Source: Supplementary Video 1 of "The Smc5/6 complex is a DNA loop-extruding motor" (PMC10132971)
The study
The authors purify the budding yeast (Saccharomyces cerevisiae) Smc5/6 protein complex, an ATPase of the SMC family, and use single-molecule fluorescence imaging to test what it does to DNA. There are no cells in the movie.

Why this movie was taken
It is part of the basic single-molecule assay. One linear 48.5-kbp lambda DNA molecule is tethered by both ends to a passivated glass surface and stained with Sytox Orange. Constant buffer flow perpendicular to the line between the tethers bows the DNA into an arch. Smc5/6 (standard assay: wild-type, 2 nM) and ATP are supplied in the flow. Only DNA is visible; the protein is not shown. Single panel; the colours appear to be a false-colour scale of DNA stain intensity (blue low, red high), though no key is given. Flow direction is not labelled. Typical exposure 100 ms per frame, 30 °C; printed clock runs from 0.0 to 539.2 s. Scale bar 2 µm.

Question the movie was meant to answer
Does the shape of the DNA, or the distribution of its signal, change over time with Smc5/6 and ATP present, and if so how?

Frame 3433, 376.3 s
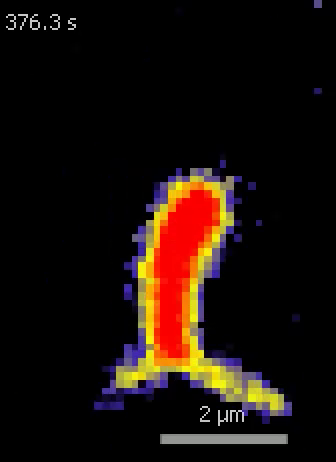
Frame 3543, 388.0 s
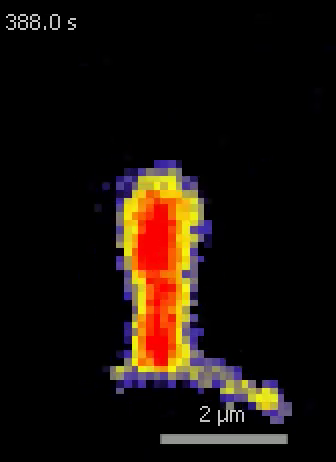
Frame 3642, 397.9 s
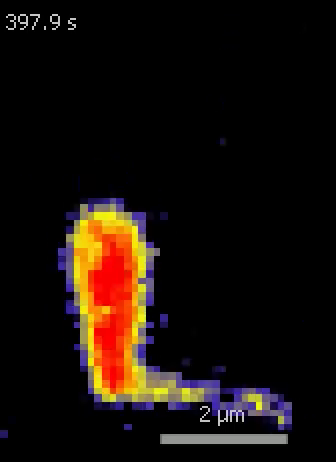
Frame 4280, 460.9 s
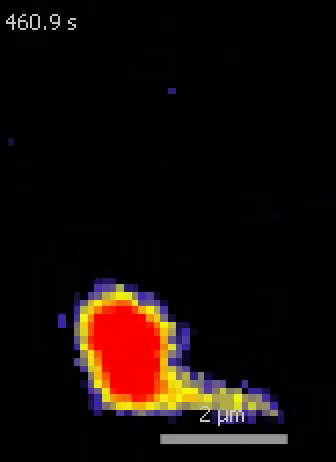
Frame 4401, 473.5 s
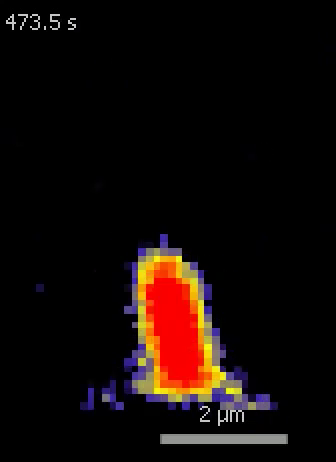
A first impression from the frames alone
The loop base slides to one anchor, almost consumes that arm, then returns while the loop persists. Seen: from 388.0 to 397.9 s the junction slides toward the near tether. From about 399 to 436 s almost no near arm is visible and one arm spans the gap. By 473.5 s the junction is back near midway and the near arm reappears at its original anchor. The stem persists throughout. Inference: the move takes about 10 s, the stay tens of seconds and the return about 13 s, which is long for elastic relaxation of arms this short. DNA has probably passed through the complex in opposite senses on the two sides, or the whole grip translocated or slid along DNA at roughly constant loop size. A held loop could therefore still be mobile, a state distinct from extruding, static or released. Temporary surface sticking near the anchor is the main alternative.

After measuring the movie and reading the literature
A finished DNA loop wanders along its DNA
In one movie of one DNA molecule, the base of a finished DNA loop drifts to one end of the DNA, stays there about 40 seconds and drifts back without the loop opening; the paper already reports that finished loops move along the DNA in either direction.

No test in this movie can decide what moves the loop: the protein is invisible, the DNA carries no landmarks, and no ATP-free or mutant movie is supplied. What can be checked is the movement, and the movement is there, once, in one molecule.

Smc5/6 forms the loop within about 15 s and the loop lasts some 500 s. Its base stays 1.0-1.55 um from the left tether until 387 s, is 0.5 um away at 394-400 s, and lies 0.1-0.24 um away from 400 to 436 s while the near arm fades to almost nothing and the far arm spans the gap. The far anchor does not move. The return takes 35-40 s, not the 13 s first given.

During the slide the stem keeps its length and tilt, so I infer that DNA passed through the junction. Afterwards the loop does not look constant: the stem shortens from 2.7 to 1.5 um and partly recovers. Because it also widens, and because the arch left after release is shorter than at the start with no loss of signal, weaker stretching by flow probably explains most of this. Flow was not measured. The far arm brightens beyond its gain in length and later dims, so some DNA may leave the loop and return, but the saturated stem cannot be weighed and later frames do not keep the trade-off.

The base was already moving before the slide: 11-s displacements reached 0.62 um against 0.72 um in the event, a comparison made after the event was chosen. The other movies give limited support. In Supplementary Video 3 the labelled loop base comes within about 0.3 um of one tether and retreats 1.5-1.9 um, but the loop was still forming; Video 4 only drifts one way and Video 2 shows no clear slow wander. None of the three shows a long stay. The stay may reflect retention at a DNA end, which the paper shows for complexes without loops, or brief surface sticking.

The paper reports the behaviour: halted loops "occasionally moved along DNA in either direction", with a kymograph and side-flow pictures ending in the same L shape, and a labelled loop with one visible arm in Ext. Data Fig. 6. Partial loop shrinkage is published for cohesin. What remains is one anchor stay and return in one molecule, of low interest.

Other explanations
(a) Surface sticking of the loop base near the anchor: about 20% for the pause, not for the slide. For: junction scatter 0.05-0.12 um at 400-436 s and flat MSD; a sticky surface is shown in Ext. Data Fig. 2a. Against: sticking does not move DNA through the grip; a very short near arm also damps motion.
(b) Flow change or tilt moving a fixed junction: about 5% for the slide. For: flow seems weaker from about 400 s. Against: during the slide the stem was at its longest and tilt was -4.7 degrees, as before. It is the main explanation of the later stem shortening.
(c) Near arm hidden behind the stem or detached: under 5%. The base sits at y about 400-405 against anchor levels of about 389 and 408, and the near arm returns at the same foot.
(d) Motor switching, reeling one side and releasing the other: about 25% as the mechanism inside the best explanation; untested.

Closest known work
PMC10132971 (source, opened) is nearest: same assay and protein, finished loops moving both ways, including a side-flow example ending near one tether. Left as new: only the roughly 40 s stay at the anchor and the return, in one molecule.
PMC10132984 (opened, passages): cohesin loops move towards one tether on meeting CTCF, or shrink without fully opening, losing on average 35% of looped DNA. Differs: cohesin with a roadblock.
PMC6881171 (abstract only): permanent cohesin bridges slide in trans. Differs: no extruded loop.

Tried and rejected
Duplicate kept frames: none. Stage drift: rejected. Loop DNA by integrated signal: unusable, saturated. Constant loop size and a 13 s return: not supported. My earlier claim that loops wander in 3 of 3 other movies is withdrawn: measured, it is clear in 1, one-way in 1 and weak in 1. In a check the automatic scale bar for Video 3 was wrong (29 px/um, because the caption interfered); distances given here are rescaled with about 75 px/um read from a check. Video 2 and 4 traces come from displayed kymographs, with Video 2 time and length scales approximate. Junction tracking fails after about 515 s. The clock jumps between about 57 and 105 s; the event is not affected.

